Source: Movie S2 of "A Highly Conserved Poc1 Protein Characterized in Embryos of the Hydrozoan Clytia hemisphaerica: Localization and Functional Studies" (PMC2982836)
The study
Poc1 is a known component of centrioles and of the basal bodies of cilia. The authors examine where it is found in Clytia embryos and what happens when its synthesis is blocked by a morpholino antisense oligonucleotide (Poc1-MO), injected into the egg before fertilization. The morpholino only affects protein made after fertilization; maternal protein may remain.

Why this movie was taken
It follows gastrulation live in two embryos filmed in parallel. Left, labelled Control: uninjected. Right, labelled Poc1-MO: from an egg injected with 2 mM Poc1-MO. Transmitted light (the caption says DIC), no fluorescent markers. The oral pole is at the top; the space inside the early embryo is the blastocoel. Embryos are held in agarose to keep them in view, which does not prevent rotation around their long axis. One image every 4 min; the caption states 19 h in total, though the 217 frames in the file would give about 14.5 h at that interval. No clock or scale bar is visible.

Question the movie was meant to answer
How does development through gastrulation compare between an uninjected and a Poc1-MO embryo, in cell behaviour, timing and shape?

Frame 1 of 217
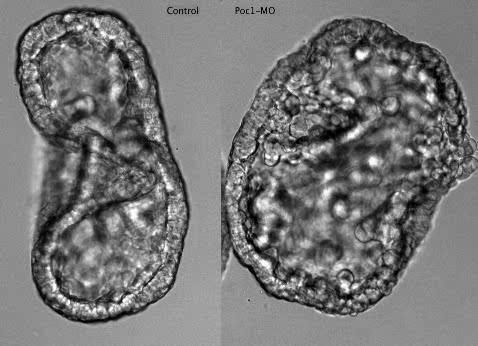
A Clytia embryo at this stage is a hollow ball, with a one-cell-thick epithelium around a fluid-filled blastocoel. In this species, oral-pole cells normally loosen from the epithelium, ingress and migrate toward the aboral pole, filling the cavity with future endoderm while the embryo elongates into a ciliated planula. Centrioles serve this system twice, at the spindle poles of dividing cells and as basal bodies of the cilia. Blocking new Poc1 synthesis therefore tests whether division, ciliation or epithelial integrity, and through them gastrulation, fail as maternal protein presumably runs down.

The control is a blastula that has not visibly begun ingression. Its wall is a continuous, tightly packed epithelium, and no clear mass of cells lies beneath the oral pole. A deep infold pinches it into two lobes; this is probably the irregular folding common in early Clytia blastulae rather than invagination, since gastrulation here is by ingression.

The Poc1-MO embryo is also hollow, but less orderly. Part of its wall remains a coherent layer, while elsewhere rounded cells bulge into the blastocoel, and a cluster protrudes outward from one flank. These cells look poorly integrated rather than regionally ingressing. Faulty divisions, weak adhesion or injection damage could each explain this, and one frame cannot separate them.

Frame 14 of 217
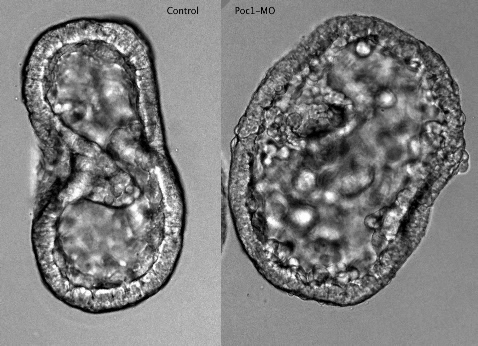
Over these roughly 50 minutes both embryos are still consolidating their epithelium, and neither shows a localized oral mass of ingressing cells. In the control, the wall becomes smoother and thicker, with taller, closely aligned cells and a sharper basal border facing the blastocoel. The infold turns from long, thin sheets into a shorter, thicker wedge as the embryo shortens slightly. Tighter lateral adhesion and apicobasal elongation probably drive this compaction, drawing a folded sheet toward a simpler shape.

The Poc1-MO embryo does much the same less completely. Its lumpy surface evens out into a more continuous layer, and the cell cluster on its flank shrinks to a few bulges, probably by reincorporation, although cell loss or a change of focus is possible. This softens the earlier reading of poor integration: much of that disorder was reversible, so epithelial assembly is not blocked. Rounded cells still line or lie within the blastocoel, and its internal fold persists. Whether these cells reflect Poc1 depletion, injection damage or delay remains open.

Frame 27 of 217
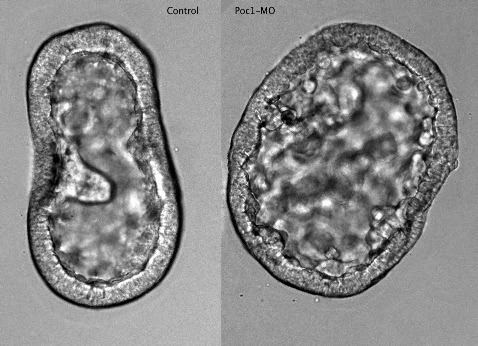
Both embryos keep compacting over these roughly 50 minutes, and neither has begun visible oral ingression. In the control, the epithelium draws its infold back into the wall: thin sheets crossing the blastocoel become a blunt wedge on one flank, and the waist between the two lobes opens. The wall also thickens, notably at the oral pole, while its basal border stays smooth. Cells are probably elongating along their apicobasal axis and tightening against their neighbours. Because the infold recedes, it was indeed a leftover fold and not an invagination.

The Poc1-MO epithelium follows the same course later. Its outer surface smooths early and the bulging flank cells disappear, then its internal fold gradually loses definition. Neither embryo is turning yet, so this is not an effect of rotation, although focus could contribute. A continuous, thicker wall now surrounds the cavity, so cells can still polarize and cohere, perhaps using maternal Poc1. The clearest remaining difference is basal: rounded cells cling to the inner surface in clumps, and some appear loose in the blastocoel. Their scatter around the wall suggests extruded or unincorporated cells rather than early endoderm.

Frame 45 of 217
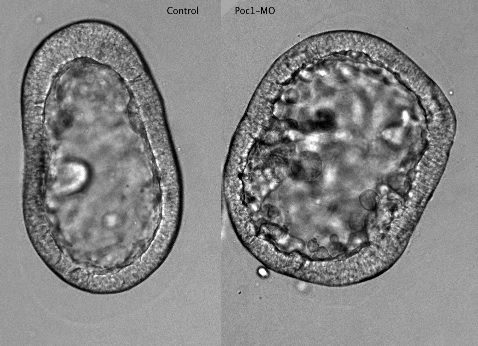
The control is establishing an oral-aboral difference in its epithelium before releasing any cells. Over these roughly 70 minutes its wall becomes clearly thickest at the oral pole, where the blastocoel narrows to a blunt tip, probably because presumptive endoderm cells elongate there ahead of ingression. The basal border stays intact, so gastrulation has not visibly begun. The infold shrinks to a small knob and the waist nearly disappears. The embryo also starts to move: it shifts slightly from the beginning of the interval and turns freely by its middle, so the knob goes from profile to face-on, vanishes, then returns. Clytia embryos begin ciliary swimming at the late blastula stage (PMC12221298), so this is presumably the onset of ciliary beating; only profile views of the knob show true shrinkage.

The Poc1-MO epithelium also thickens and the embryo contracts slightly, but it gains height all around, with no distinct oral thickening in the views available. Rounded cells still line much of the basal surface. Its flattened flank keeps the same orientation for about an hour, then in the last 8 minutes the embryo begins to turn from one image to the next. Effective ciliary beating may therefore start later here than in the control, or the agarose may have held this larger embryo more tightly until it shrank.

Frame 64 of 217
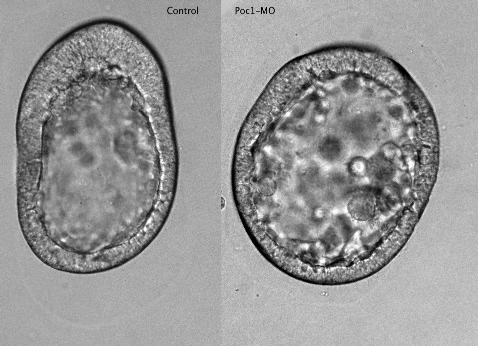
The control is starting to gastrulate. Over these roughly 75 minutes its oral epithelium thickens further while the flanks and aboral wall stay thin. From about the middle of this period, in views that show the right side of the embryo, its oral basal border breaks into small rounded bulges, and by the end a row of rounded cells hangs beneath it. Presumptive endoderm cells are probably shifting their contents basally and loosening from neighbours, an early step of ingression; whether any is fully free cannot be seen. The embryo also shortens slightly, and its infold flattens to a low bump whenever rotation brings it into profile.

The Poc1-MO embryo rounds up and now turns from image to image, so motile cilia probably work, perhaps built with maternal Poc1. The turning reveals a territory of its own: a broad, thick sector of wall bulges on one side in some views and is replaced within minutes by a thin, even ring in others. This is probably its presumptive oral endoderm, off the visible axis in a tilted or misshapen embryo. The basal border of this sector still looks mostly smooth while the control's is already breaking up, so ingression probably begins later here. Rounded cells of very different sizes remain in the blastocoel, near many parts of the wall, still resembling excluded cells more than endoderm.

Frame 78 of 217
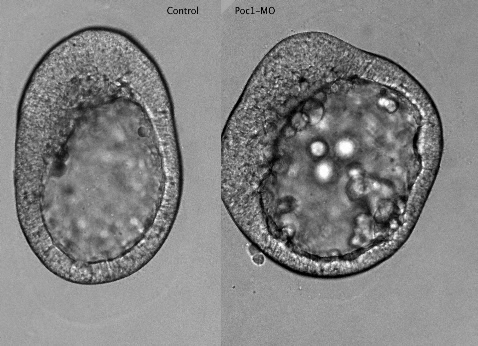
The control is now ingressing. Beneath its thick oral epithelium, the bulging basal border has become a layer of loosely packed, rounded cells several deep, while the flanks and aboral wall keep a clean basal edge. The cells extend farther down one flank, which rotation carries from side to side, so the presumptive endoderm is advancing asymmetrically, probably by crawling along the wall's basal surface. The embryo has not clearly elongated.

The Poc1-MO embryo is beginning the same step. Its thick oral sector turns out of profile for about 15 minutes and returns, and then stays in view as turning slows. It is broad and bulging, centred on one side, presumably the oral territory of a tilted or misshapen embryo. Its basal border roughens early in this interval and, in the last quarter of an hour or so, small rounded cells crowd beneath it, consistent with early ingression. Ingression is therefore not blocked, and seems to trail the control by less than an hour, as far as the changing views allow. The scattered larger cells in the blastocoel remain separate from this region, supporting their reading as excluded cells.

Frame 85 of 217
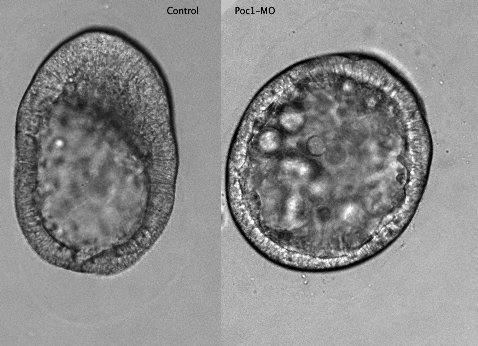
The control continues ingression without a clear advance of its endoderm front. Its oral mass stays several cells deep, and the long tongue of cells swaps flanks within about 12 minutes as the embryo turns. It then stays on that flank for the rest of the interval, so turning has almost paused, and it reaches about as far aborally as before. This confirms that the asymmetry belongs to the embryo. A small cleft indents the basal surface at the aboral pole; rotation had already brought it briefly into view, and it now stays visible during the pause. It could be a local fold in the epithelium, perhaps a remnant of earlier folding.

The Poc1-MO embryo holds still for the first half, then swings its thick oral territory out of the focal plane, leaving a nearly even ring of columnar epithelium. Ingression has therefore not reversed; the embryo is now probably viewed closer to along its oral-aboral axis. Such turning suggests that some cilia beat, though passive drift is possible. The large rounded cells shift with the turn, largely keeping their arrangement, with no sign of independent crawling.

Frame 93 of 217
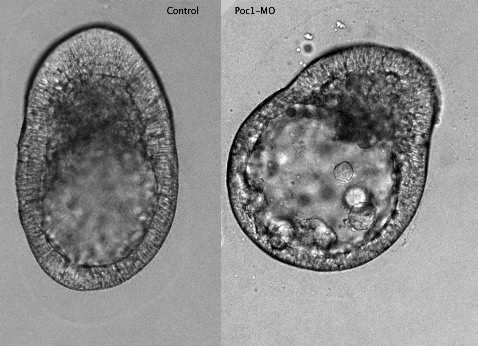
The Poc1-MO embryo is clearly gastrulating. Its oral territory swings back into profile, mostly within about 8 minutes, too fast to be growth, so the earlier even ring was indeed a viewing effect. The oral epithelium forms a broad dome set off from the rest of the wall by a shoulder, and a dense mass of small cells, several deep, fills its base and advances further along one side. Presumptive endoderm can therefore form and ingress in number, perhaps supported by maternal Poc1. The large rounded cells and aggregates in the blastocoel are mostly away from this mass and seem carried by the turn, still like excluded cells.

The control keeps ingressing and has lengthened slightly, even between similar views, perhaps the first hint of elongation. Beneath its oral pole, a columnar outer layer is becoming distinguishable from the looser cells within, as presumptive endoderm separates from ectoderm. The aboral cleft comes and goes with rotation, so it is a local fold on one side.

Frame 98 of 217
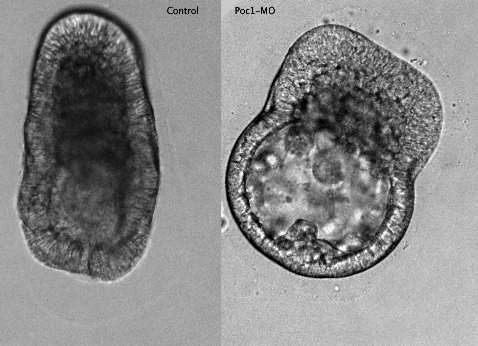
The control now couples ingression to a change in body shape. Its dense endoderm mass fills the oral half and its front moves past mid-length, while the embryo narrows progressively, most strongly around this mass, and lengthens after a brief shortening. Other work attributes Clytia elongation to planar-polarity-dependent intercalation of both the ectoderm and the ingressing endoderm (PMC12221298), so both layers are probably rearranging here, although turning of an embryo that is not round in section may add to the narrowing. The aboral cleft reappears in a flattened aboral end.

The Poc1-MO embryo turns repeatedly: similar views return about 12 minutes apart and bring the large rounded cells back near their earlier positions. This favours active ciliary rotation over passive drift. In matched views, its oral dome becomes more sharply set off by a waist, and small ingressed cells pack its base. Their front advances little, leaving most of the aboral cavity open. Ingression therefore continues, but migration and elongation lag behind the control; a wide, misshapen cavity could contribute as much as Poc1 loss.

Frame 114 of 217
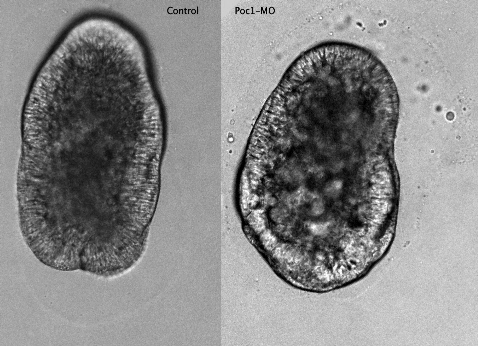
The control has essentially completed endoderm migration. Within about 20 minutes its cells occupy the remaining aboral cavity, leaving a solid core inside a columnar ectoderm. The embryo does not lengthen further, so filling and sustained elongation are separable here. Its aboral cleft persists, and a flank bulge comes and goes with rotation.

The Poc1-MO embryo is catching up. Its endoderm front advances aborally over most of the hour while the cavity shrinks; the thick oral dome resolves into a thinner columnar ectoderm around ingressed cells, and the waist largely smooths out. The embryo narrows markedly without clear lengthening, so it probably loses blastocoel fluid as well as rearranging cells. Filling looks nearly complete at the end, though that last jump coincides with a changed view. The large rounded cells become crowded among the endoderm, their fate unclear. The migration lag I noted was thus mainly a delay, under an hour here, and new Poc1 synthesis seems dispensable for gastrulation, if the knockdown is effective.

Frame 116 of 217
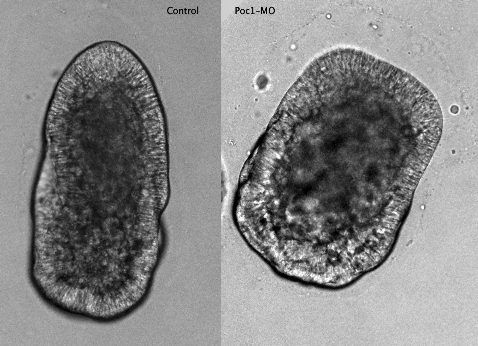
Both embryos now appear to be past endoderm migration and are organizing into two layers. In the Poc1-MO embryo, ingressed cells fill the interior in three successive, quite different views, so the filling I hedged on last time was real and not an effect of rotation. A continuous columnar ectoderm surrounds this core, clearest around the broad, blunt oral end; the aboral part stays lumpier, and pale patches within the core may be the large rounded cells. The embryo remains wide, with no clear elongation.

The control ends slightly narrower, about a tenth longer and more tapered orally, with a sharper ectoderm-endoderm boundary. Intercalation in both layers would produce such a shape. Almost all of this appears in one step, however, as the control shifts within its field and its oral end, until now blurred, comes into focus. The Poc1-MO embryo shows no comparable step, and a particle beside it stays in place, so the control was more probably tipped into the focal plane or refocused than filmed across a long gap. The apparent lengthening may therefore have built up earlier unseen, and gives no rate of elongation. The aboral cleft is out of view, probably through rotation, and small steps remain on both flanks.

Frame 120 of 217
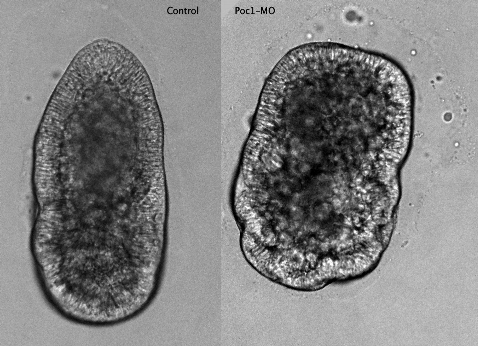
Both embryos are holding a two-layered organization while cilia probably keep them turning, and neither changes shape much beyond what rotation explains. The control stays long and orally tapered in five successive views. The shape that appeared abruptly before my last note is therefore real, although its rate remains unknown. It gains almost no further length in these 16 minutes, and its flank steps shift or flatten as it turns.

The Poc1-MO embryo alternates between broad and narrower profiles from one image to the next, with a broad view returning after 8 minutes. It is thus not round in section, and its apparent narrowing at one point is not convergence. Such repeated turning argues that it retains functional motile cilia, perhaps built with maternal Poc1, although 4-minute sampling cannot give a rotation speed. Its columnar ectoderm is continuous around most of the dense core, but indentations and lobes persist in the aboral half. These look like unresolved folds carried from the irregular blastula, so tissue layering has outpaced shape regularization and elongation.

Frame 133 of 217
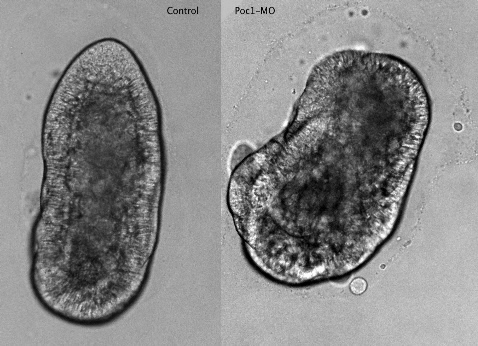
The Poc1-MO embryo keeps its two layers and lengthens modestly, but does not reach a simple axial shape: its columnar ectoderm is still bent into folds around the endoderm. Across several differently turned views in the middle of this period it is about 5% longer than before, more than rotation had produced, then looks shorter again in the notched view at the end. Over about 50 minutes an overlapping flap of epithelium and its crease show first on one flank, then the other, and finally as a deep oblique notch between the oral part and a bulging aboral lobe. Side-switching indicates continued turning, so a fold on one side of the body explains much of the changing waist. The notch is the deepest seen since filling, but without a matched view I cannot say that the tissue actively constricted. An ectoderm with more area than its core needs, inherited from the irregular blastula, could buckle this way. A granular oval body now lies just outside the flank, possibly a clump of shed cells.

The control has paused in length. Its ectoderm remains regular and thick orally, and its small flank steps shift with rotation, with slight width changes that reverse between views. Thus the difference now lies mainly in body shape rather than endoderm formation, and the folding cannot be assigned specifically to Poc1 loss.

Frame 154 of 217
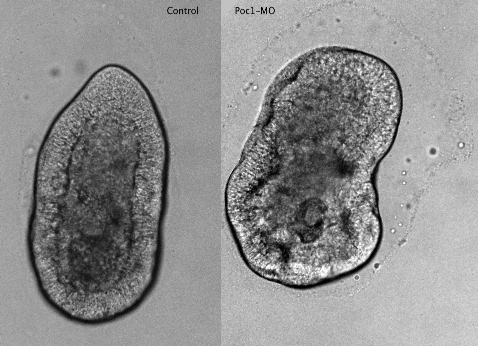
The control embryo is resting or slightly contracting along its axis while its two layers separate more clearly. It shortens steadily by about 8% over roughly 85 minutes and gains a little width, while its oral end becomes more pointed above a slight shoulder. This gradual change is unlike the flicker of rotation, though a slow tilt could contribute. The basal border of the ectoderm becomes a sharp line around a distinct endoderm core, perhaps as endoderm cells become epithelial and matrix accumulates between the layers. A shorter, broader body could reflect partial reversal of the earlier stretching or muscular tone in the ectoderm.

The Poc1-MO ectoderm remains columnar but folded. Its deep notch returns in similar views without clearly deepening, weakening the idea of active constriction; it then turns away, and a waist faces the opposite flank. From before the middle of the interval, a ring-like body with a pale centre becomes recognizable in the aboral endoderm and recurs in most later views as the embryo turns, so it is part of the tissue: possibly a small cavity, an enclosed fold, or one of the trapped large cells. The embryo gains no further lasting length.

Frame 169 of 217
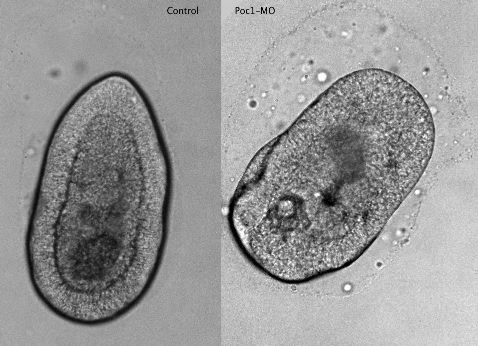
The control is consolidating its planula layers. The ectoderm-endoderm border becomes a sharp line that closes around the aboral end, and the ectoderm beside it keeps an even height. The endoderm is probably becoming epithelial against a thickening matrix. A dense aboral clump resolves within the core, perhaps cells not yet incorporated. Shortening has nearly stopped, with only a few percent lost over this hour.

The Poc1-MO embryo is becoming more regular. In similar views the flank notch is shallower than before, so the ectoderm is probably easing its folds, although a crease and overlapping flap persist aborally. The body swings oblique and looks like a blunt capsule, a few percent shorter than before, which tilt could explain. Its layer border fades, partly because the focus grazes the tissue. The ring-like body persists in nearly every view and moves with the turning embryo: a small cavity, an enclosed fold or a trapped cell. A clump of rounded bodies outside, possibly shed cells, appears on a different side every few images, and smaller particles are displaced too, consistent with currents from motile cilia.

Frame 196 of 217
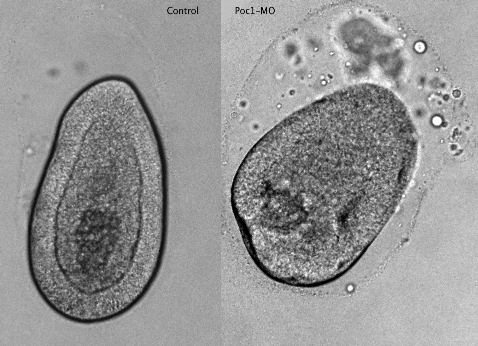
The control embryo is maintaining its planula body while refining its layers. Over nearly two hours it loses only about 2% of its length, and the ectoderm-endoderm border becomes a thin, even line, probably as endoderm cells align against the matrix. The aboral clump remains in the core, elongated and more granular; it may be yolky or degrading cells. The flank indentation changes sides as the embryo turns.

The Poc1-MO embryo keeps a smoother outline in several views, but its aboral notch returns, so folding has eased rather than resolved. It ends broader, within the range rotation produces, without elongating. The ring-like body loses its pale centre and appears as a granular, rounded mass, once with a fine arc beside it. This favours trapped cells, perhaps inside a small cavity, over an empty one. Outside, a clump of rounded bodies, possibly shed cells, repeatedly changes position around the embryo, again consistent with ciliary currents. The diffuse dark patch over its middle earlier may have been this clump out of focus.

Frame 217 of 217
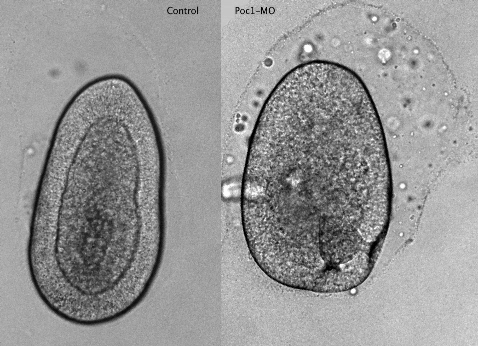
The control has settled into a two-layered planula. Its length stays the same over these roughly 85 minutes, while the thin line between ectoderm and endoderm, earlier faint orally, now closes around the oral end, probably as the remaining endoderm cells align against the matrix. The aboral clump becomes narrower and paler, consistent with its cells being incorporated or broken down.

The Poc1-MO embryo swings upright between two successive images and stays so, and its shed clump keeps changing position around it, so cilia probably still beat. Its ring-like body appears as a sharply outlined pocket, whose border seems to run to the aboral surface notch in several views. It is therefore more likely a trapped epithelial fold, perhaps enclosing cells, than the trapped cells I favoured. The body ends blunt and relatively broad, without lasting elongation.

In this pair, gastrulation is delayed but completed after Poc1-MO, while shape remains abnormal; one injected embryo cannot separate Poc1 loss from injection damage.

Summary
A hollow Clytia blastula becomes a two-layered planula when oral cells ingress and fill the blastocoel while both layers rearrange. Times assume 4 min per frame; the caption's 19 h would stretch them by up to a third. A jump in the control near 7.6 h is probably repositioning, since the other embryo shows no matching step, but a gap is not excluded.

During the first 2-3 h both epithelia compacted and mostly absorbed their folds; many rounded cells remained inside the Poc1-MO embryo. The control began to move at about 1.8 h, the Poc1-MO embryo at 2.9 h. The control's oral wall thickened from about 3 h, its basal border broke up from about 3.5 h, and cells had clearly ingressed by 5.1 h. Its endoderm passed mid-length at 6.5 h and filled the cavity by about 6.8 h, as the body narrowed.

The Poc1-MO embryo had a thick oral sector by 3.5 h, early ingression at about 4.3-5 h and an oral mass by 6.1 h. Its cavity filled at about 7.5 h, with folded ectoderm. By 14.4 h the control had a sharp boundary between layers, and the Poc1-MO embryo was smoother, broader and still notched aborally.

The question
The movie answers this partly. Both embryos gastrulate by oral ingression and aboral filling. The Poc1-MO embryo runs somewhat late: its oral border still looks smooth when the control's is breaking up (frames 53-60), and its cavity fills about 45 min later (frame 114 against 103). Its shape differs most: scattered internal cells (frames 1, 64), an oral dome with a waist (98), folded ectoderm (133), and a blunter body with an aboral pocket (217). It does narrow and briefly lengthens, its length-to-width ratio rising from about 1.2 to 1.6, against about 2 in the control, so shaping is impaired, not absent. Its turning suggests that some cilia beat. Cause remains open: there is one embryo per condition, an uninjected control, possible maternal Poc1 and no measure of knockdown.

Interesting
1. The Poc1-MO embryo starts turning about an hour after the control. Clytia embryos start ciliary swimming at the late blastula stage (PMC12221298), so new Poc1 may speed the building of working cilia. I am confident of the lag; general developmental delay or a tighter agarose hold could also explain it. High-speed imaging of cilia and basal-body staining in staged control-MO, Poc1-MO and rescued embryos would test it.

2. The control's length peaks and then recedes: it is about 12% shorter at frame 217 than at 133, while its layer boundary sharpens. The Poc1-MO embryo also lengthens briefly and then shortens. Early elongation may be partly elastic or later opposed by contractile tone. I am fairly sure of the control's shortening, although tilt could add to it. Three-dimensional imaging with cell tracking, plus muscle relaxants, would separate these.

3. Rounded cells of unequal size collect in the Poc1-MO blastocoel, rounded bodies accumulate outside it, far more than around the control, and an aboral pocket persists late. The study's cleavage movie shows slowed, uneven divisions and detached cells after Poc1-MO, so faulty divisions are plausible; injection damage is another source. The pocket is probably a trapped fold. I am confident that all exist, but their origin is uncertain and they may be unrelated. Staining nuclei, centrioles and cell-death markers in control-MO and Poc1-rescued embryos, and lineage-labelling early blastomeres, would test this.

